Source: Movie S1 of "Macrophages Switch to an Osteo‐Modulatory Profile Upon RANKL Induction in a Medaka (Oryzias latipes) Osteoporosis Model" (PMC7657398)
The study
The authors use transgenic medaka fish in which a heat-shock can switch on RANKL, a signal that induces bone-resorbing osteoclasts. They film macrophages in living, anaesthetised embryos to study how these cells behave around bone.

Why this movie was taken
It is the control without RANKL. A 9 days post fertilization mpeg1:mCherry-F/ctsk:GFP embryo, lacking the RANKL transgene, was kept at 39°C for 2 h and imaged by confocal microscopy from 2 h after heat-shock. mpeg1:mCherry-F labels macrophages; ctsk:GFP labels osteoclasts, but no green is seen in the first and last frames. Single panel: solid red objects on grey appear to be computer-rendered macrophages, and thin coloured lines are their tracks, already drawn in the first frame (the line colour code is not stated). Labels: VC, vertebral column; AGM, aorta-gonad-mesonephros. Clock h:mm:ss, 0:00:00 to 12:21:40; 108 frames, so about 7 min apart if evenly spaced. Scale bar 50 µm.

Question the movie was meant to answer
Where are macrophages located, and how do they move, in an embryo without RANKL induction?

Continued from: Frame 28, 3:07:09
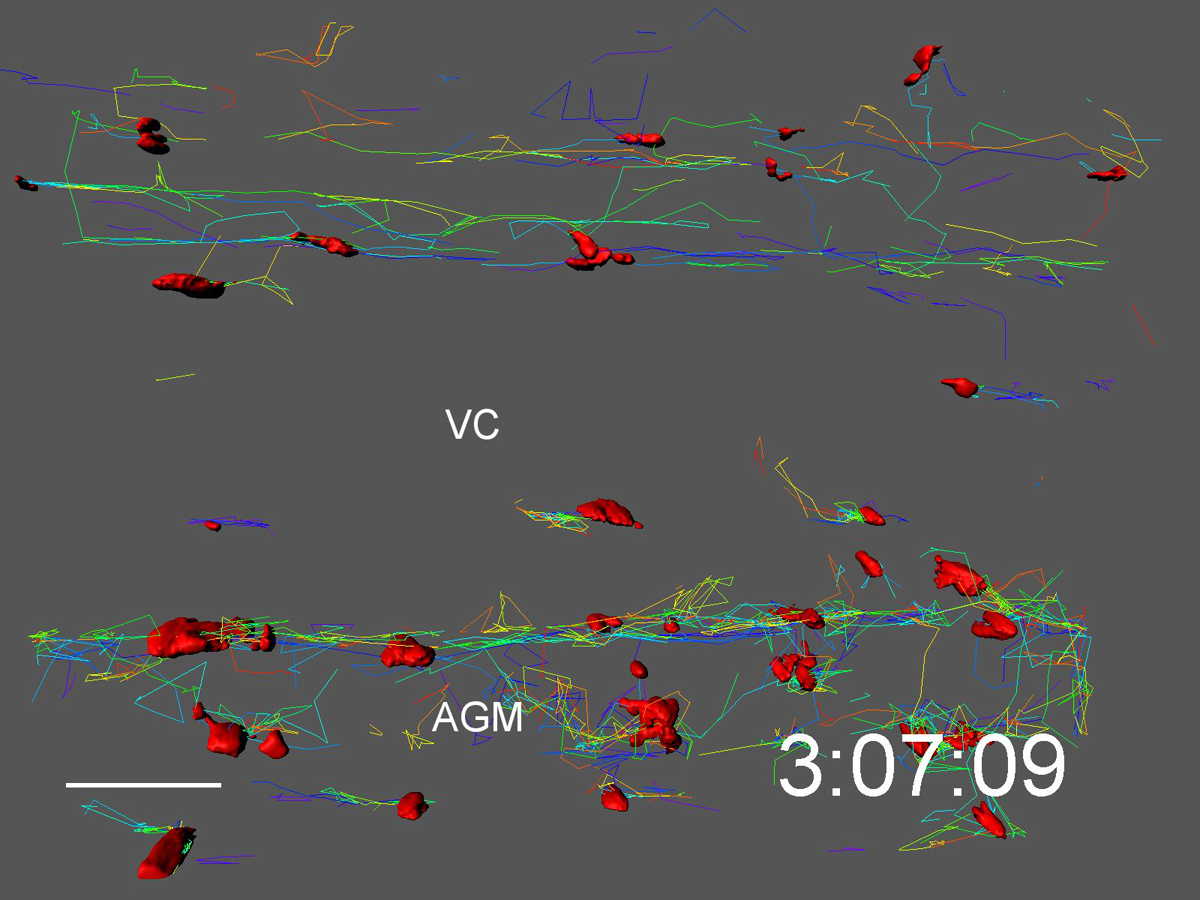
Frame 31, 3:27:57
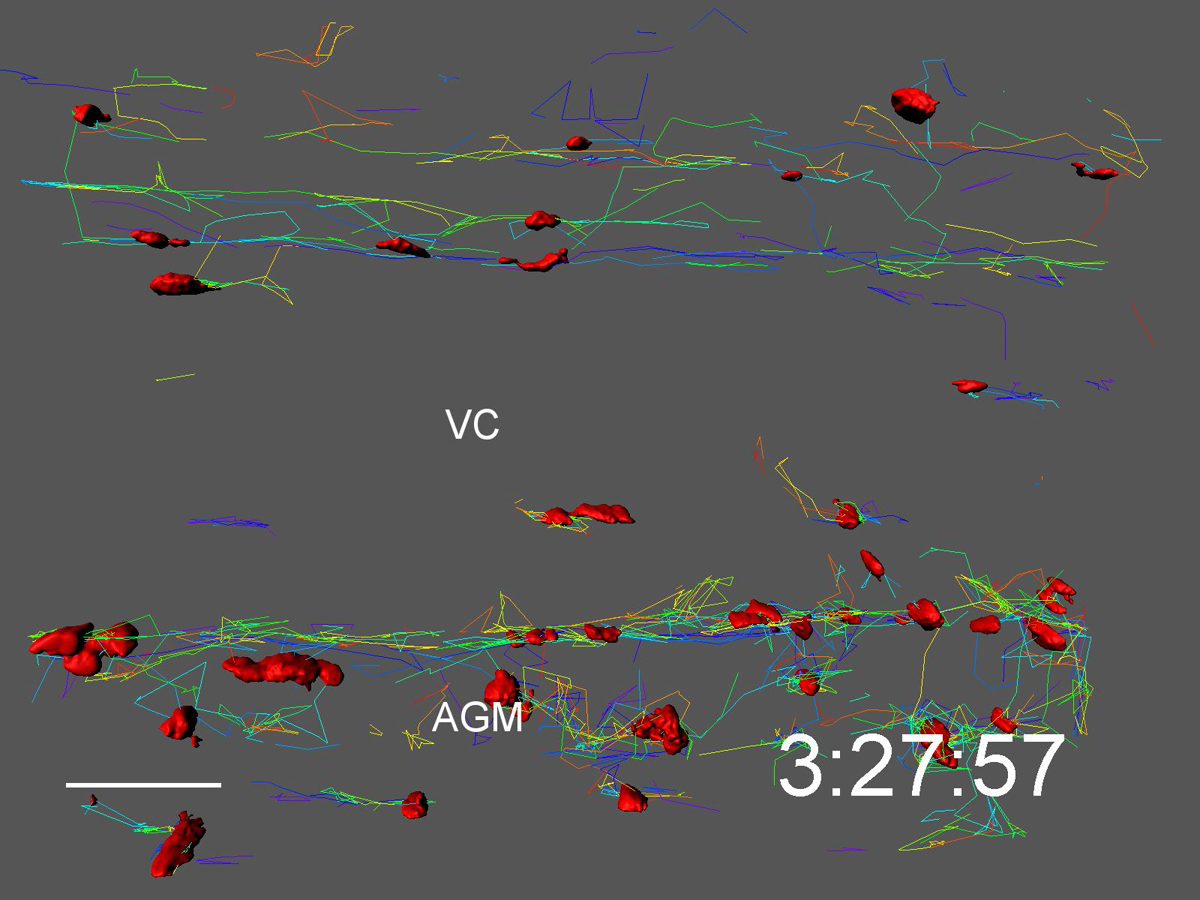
Macrophages that had been moving toward the vertebral column turn back or stall, so those approaches were excursions rather than homing to bone. The ragged-fronted one stretches back to the ventral strip within about 14 minutes, a return of roughly 17 µm. Its neighbour extends a tip columnward, then retracts almost in place. At the column's ventral margin, one macrophage reverses its recent slide, while the bulky one lengthens to about 40 µm, reaching over and past its former site, unless a second cell now touches it.

Dorsally, the macrophage I described as branching toward a crossover resolves into two bodies on adjacent routes, so it was more likely two cells in contact, though division is not excluded. The lower one stretches to about 30 µm, then shortens as it advances; the cell facing it closes in at about 1 µm/min.

The strip gains separate bodies as clusters break and re-form, consistent with continued local traffic, but contacts obscure whether they came from the AGM.

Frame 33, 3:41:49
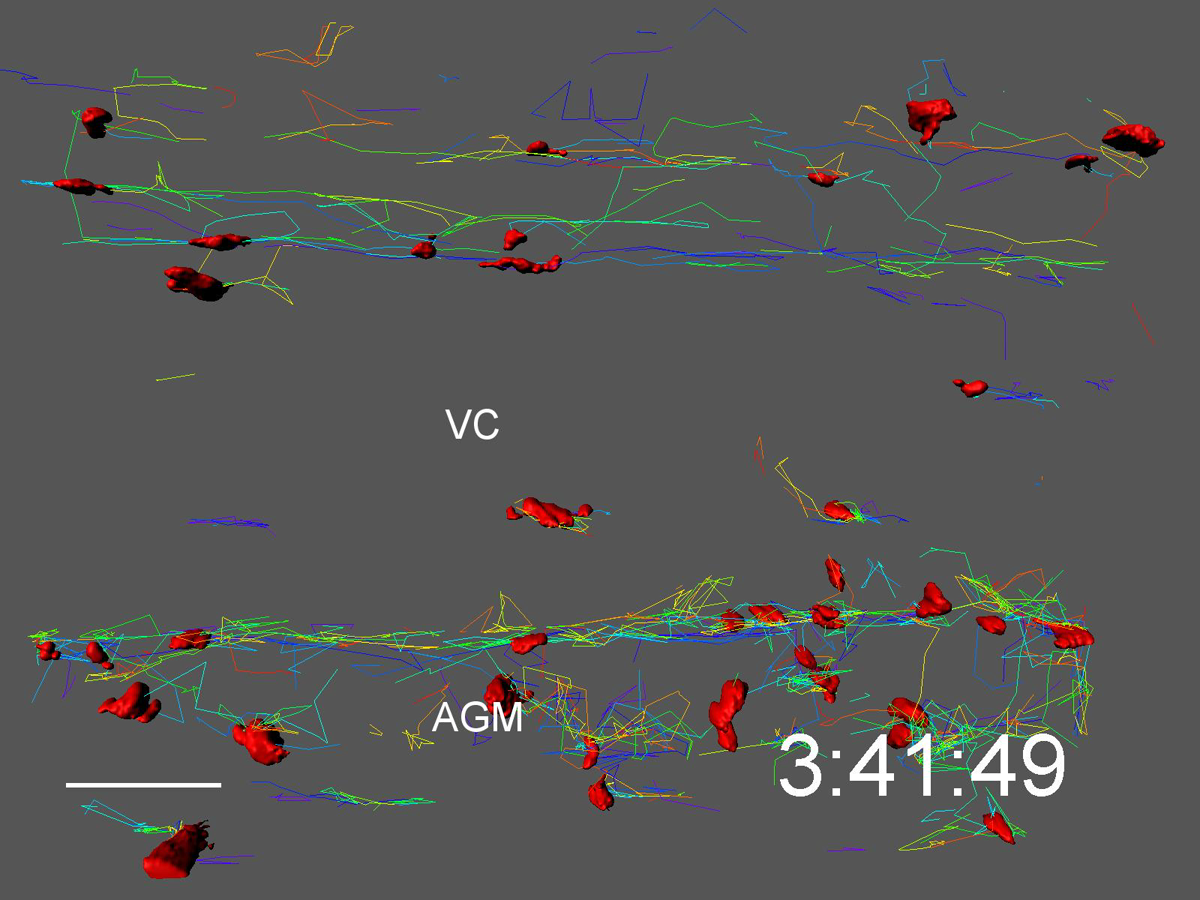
Macrophages on the ventral side are redistributing between the strip and the AGM, while those nearest the vertebral column slide along it without entering. A mass about 38 µm long at the strip shortens, trails a tail ventrally, then apparently drops about 23 µm into the AGM in 7 minutes (3 µm/min), the clearest sign yet of strip-to-AGM traffic. A neighbouring cluster breaks into small bodies. Elsewhere in the AGM, a bulky macrophage migrates about 20 µm, then elongates toward the strip.

At the column's ventral margin, the long bulky macrophage gathers its mass about 12 µm along the axis, as in a crawl, though its transient two-lobed form still allows two touching cells. The neighbour extends and withdraws a tip. The macrophage that had approached from the strip becomes ragged and shifts axially, no closer to bone.

Dorsally, one macrophage covers about 16 µm in 7 minutes, then slows, while others enter at both ends of the field, showing that immigration alters the count.

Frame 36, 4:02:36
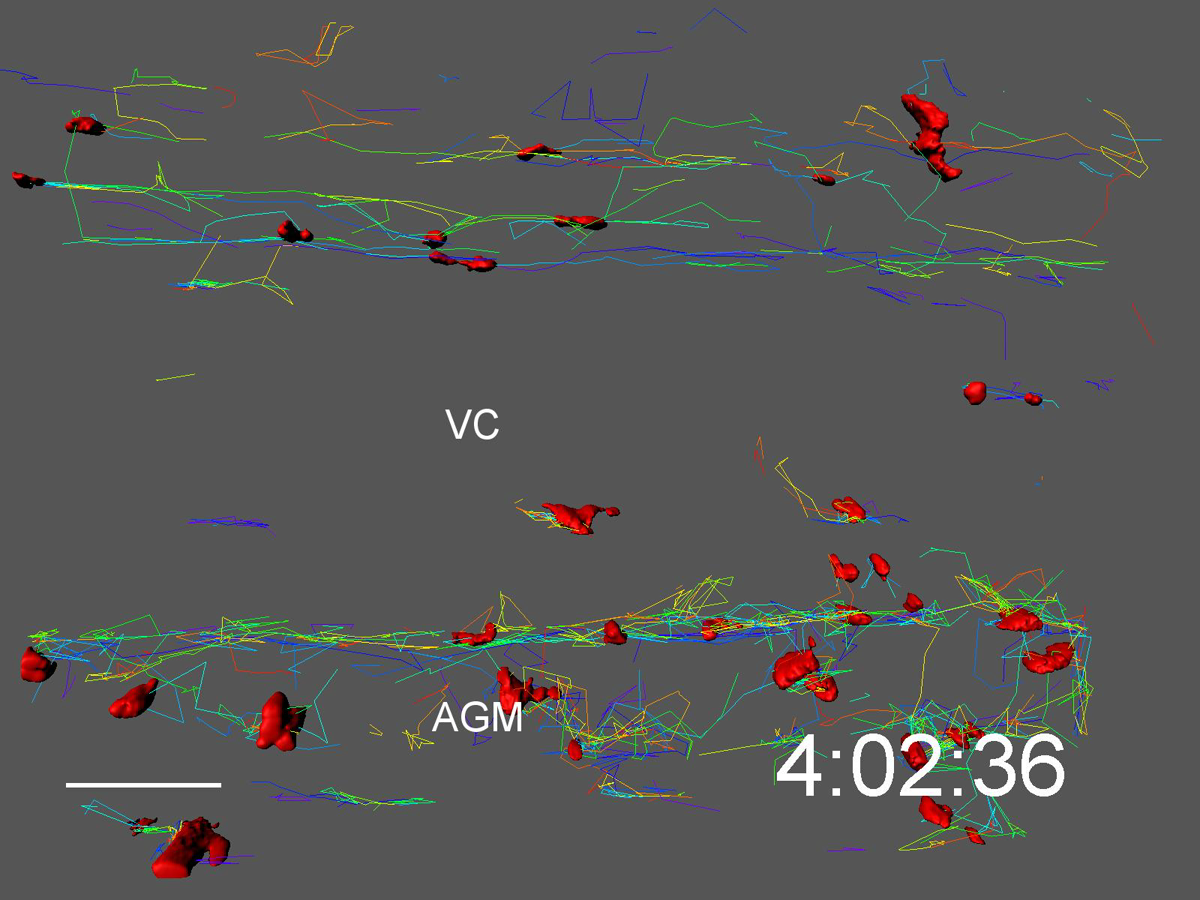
Macrophages are mixing among the AGM, the strip and the tissue below the vertebral column, still without gathering on bone. An AGM macrophage rounds up from an elongated, briefly dumbbell shape as it travels about 28 µm (1.3 µm/min) to a neighbour near the strip, perhaps meeting it by chance. Another appears to leave the strip columnward, about 10 µm in the last 7 minutes, stopping beside the earlier visitor, which has only shifted axially.

At the column's ventral margin, the bulky macrophage backs up about 11 µm and extends a tip, so its last displacement was part of probing, not a sustained crawl. A second small body appears level with the column, possibly from another depth.

Dorsally, one macrophage switches to an adjacent route, pauses and flattens, then advances about 21 µm in 7 minutes (3 µm/min), probably polarising along a guiding surface. The bulky one near the column's dorsal margin vanishes abruptly, probably leaving the rendered volume; death is not shown.

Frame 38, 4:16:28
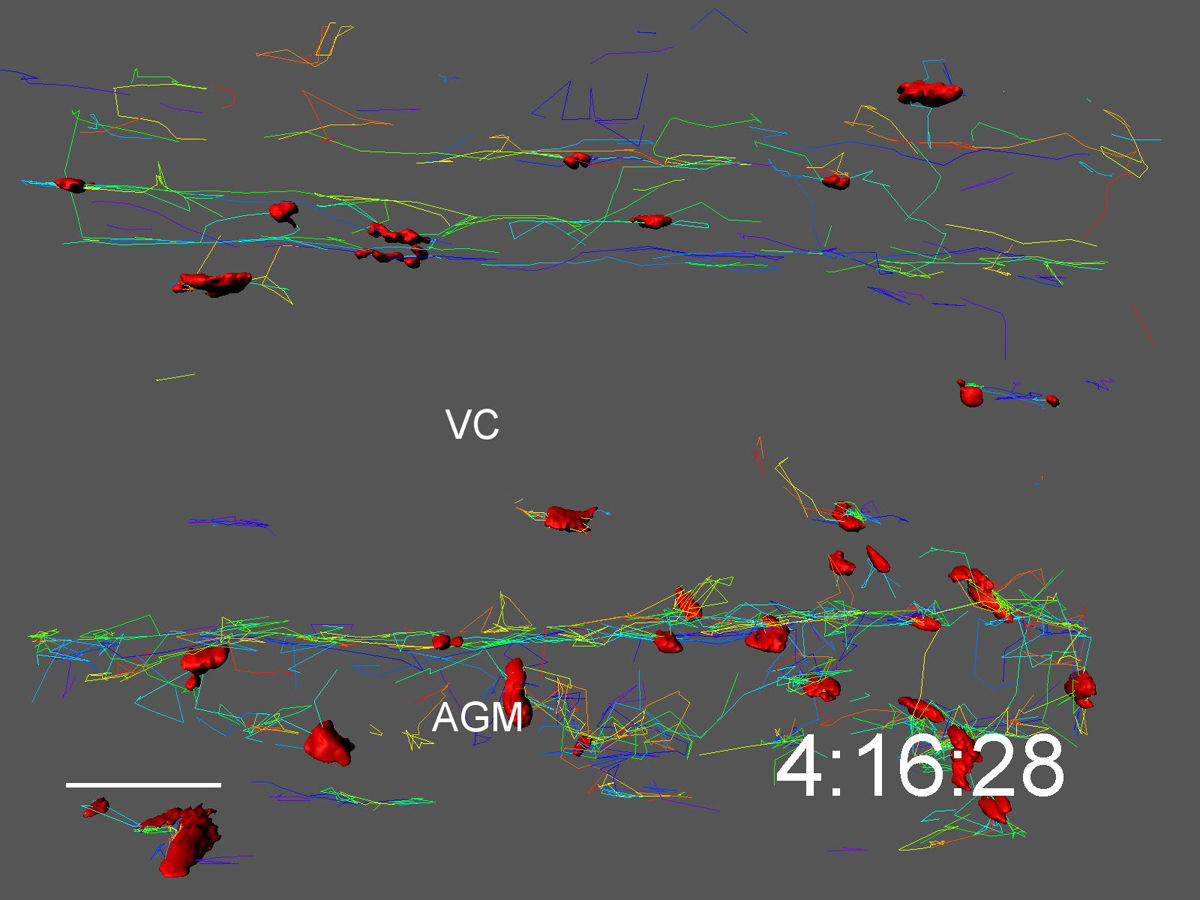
Macrophages keep shuttling between the AGM and the strip beneath the vertebral column, and their encounters are short-lived. The AGM macrophage that had met a neighbour leaves it and rises about 12 µm to the strip in 7 minutes, then slides axially. Another stretches toward the strip before its body follows, about 26 µm in all (nearly 2 µm/min), mostly in the second half. A third moves about 17 µm, mostly along the axis and only slightly deeper into the AGM, so cells here do not all head for the strip.

A strip macrophage elongates toward the column, but the two earlier visitors stay put and the bulky one at the margin withdraws its tip, rocking about 12 µm along the axis and most of the way back.

Dorsally, two macrophages touch, then elongate side by side on adjacent routes while another crawls steadily the opposite way. A bulky macrophage reappears at the column's dorsal margin where one had vanished, supporting a depth or rendering dropout over death, though replacement is possible.

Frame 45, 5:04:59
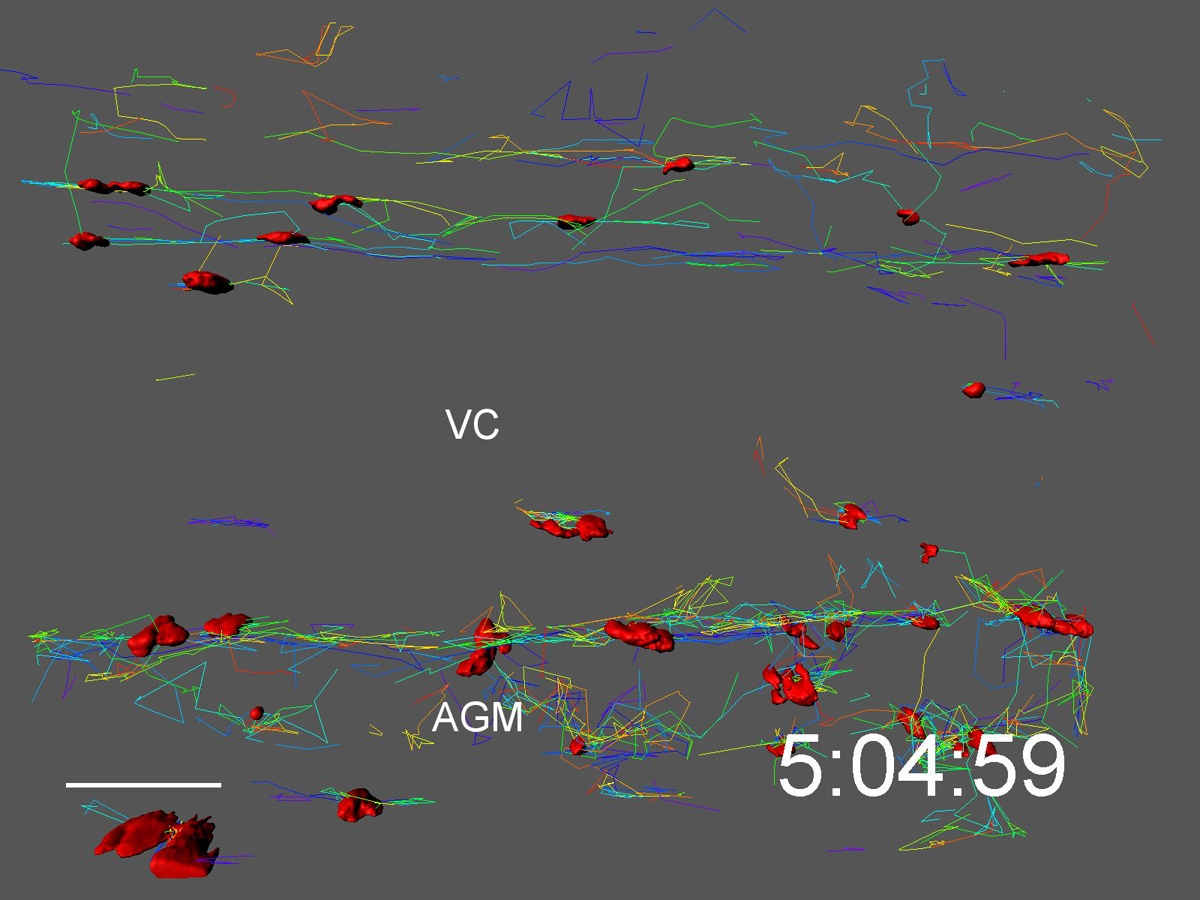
Macrophages that had lingered between the ventral strip and the vertebral column abandon that space, so staying there did not commit them to bone. Both earlier visitors stretch ventrally and rejoin the strip within 14 minutes (roughly 18 µm); a small ragged one later occupies the gap nearby. The two at the column's ventral margin stay, one elongating to about 26 µm, and the second small body level with the column disappears.

Exchange below now runs both ways at once. A large AGM macrophage elongates and climbs to the strip, where a chain of touching bodies forms and then breaks up, while a strip macrophage beside it sinks into the AGM. Deeper still, below the AGM, a stationary mass nearly doubles in area. Its flat face suggests it is cut off by the edge of the imaged volume, so it may be clustered macrophages or one bright structure.

Dorsally, the touching pair separates onto adjacent routes, and a neighbour drops to the lower route, covering about 63 µm (1.3 µm/min). Two others reverse; one pauses, compact, before racing back about 30 µm in 7 minutes (4 µm/min). Repolarisation, rather than a fixed directional cue, probably drives this patrol.

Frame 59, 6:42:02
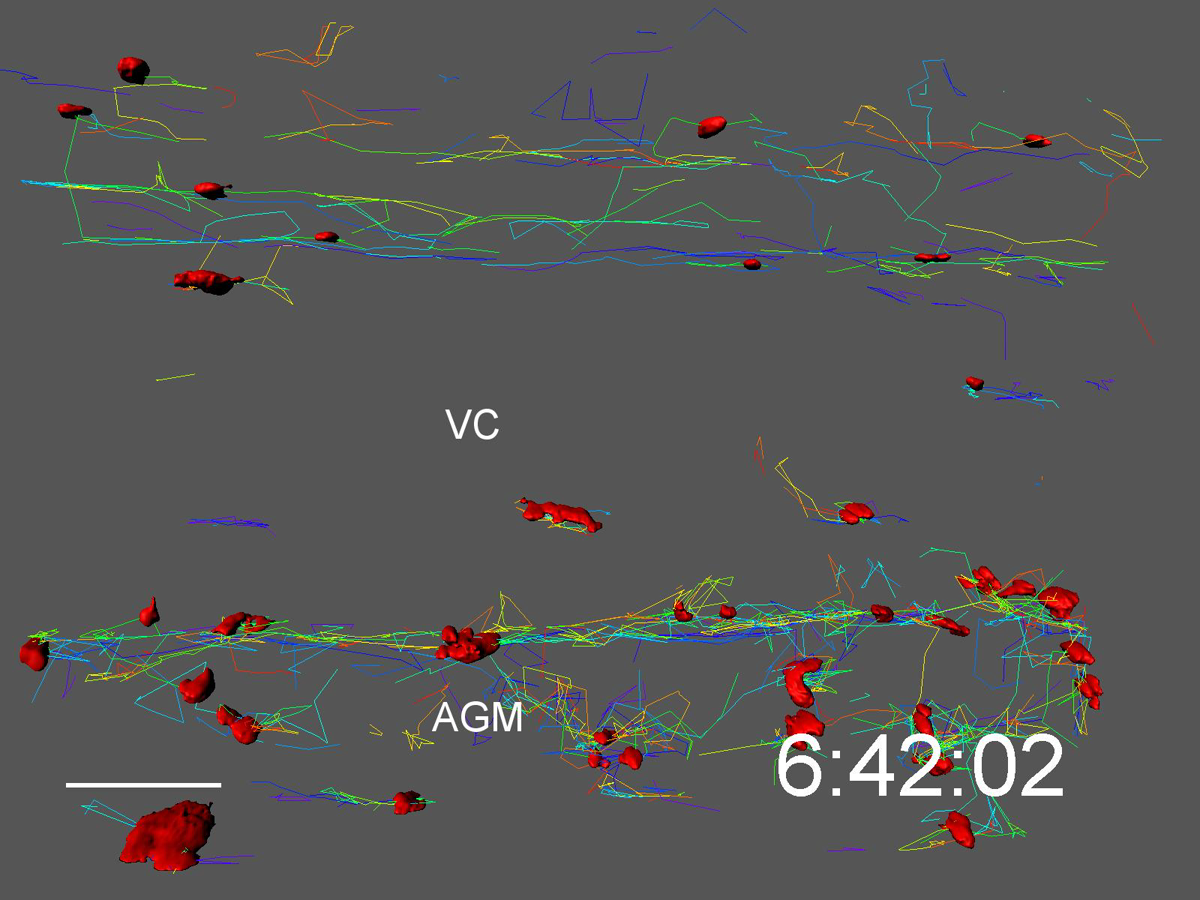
Macrophages next to the vertebral column now behave like residents tethered to a site, moving out and back without accumulating. At its dorsal margin, the bulky macrophage branches and shifts about 26 µm along the axis in 14 minutes (nearly 2 µm/min), then is back by 28 minutes. At the ventral margin, its counterpart appears briefly as two bodies, rounds up with a tip toward the column, then re-elongates in place, so either one cell thins greatly or two touch there. The small one level with the column, which used to shuttle, stays put. No ctsk:GFP appears.

Dorsally, a bulky macrophage drops about 25 µm toward the column in 21 minutes, then sweeps roughly 54 µm away from it and across the routes in the next 21 (2.6 µm/min), again showing a crossover.

The small ragged visitor between strip and column disappears, perhaps joining the strip. Several bodies gather where the strip meets the far end of the AGM tracks, roughly 20 µm short of the column, so local crowding is not recruitment to bone. Below the AGM, a lobed body separates into two, of which one later remains; touching cells seem likelier than division.

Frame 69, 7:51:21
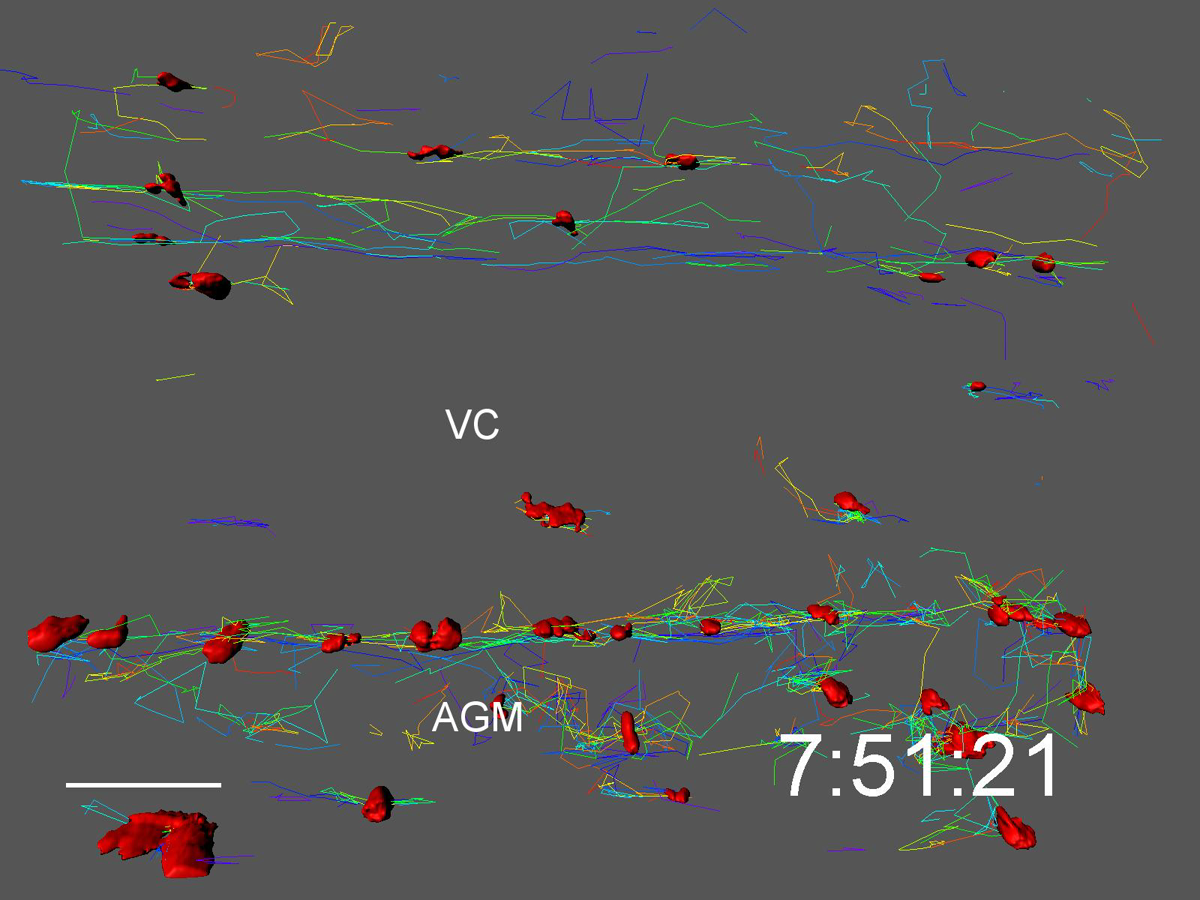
Macrophages keep patrolling more than an hour later, and the ones beside the vertebral column still hold their sites. At its ventral margin the bulky macrophage stays, while its neighbour, still for most of the interval, stretches and shifts about 7 µm toward the column in the last 20 minutes. That may be the start of an excursion, but one short move does not show homing. No ctsk:GFP appears.

Dorsally, one macrophage crawls about 115 µm along its route (1.7 µm/min), showing that patrol can be persistent. Another runs about 70 µm in 35 minutes while crossing to an adjacent route, fastest early, then stalls. A third appears to advance and then turn back, again suggesting cells repolarise independently.

At one end of the AGM, two macrophages come together and apparently climb 15–20 µm to the strip, emptying that pocket. Along the strip, a 38 µm chain forms and resolves into smaller bodies, and the far-end crowd loosens and regroups, so these contacts are transient.

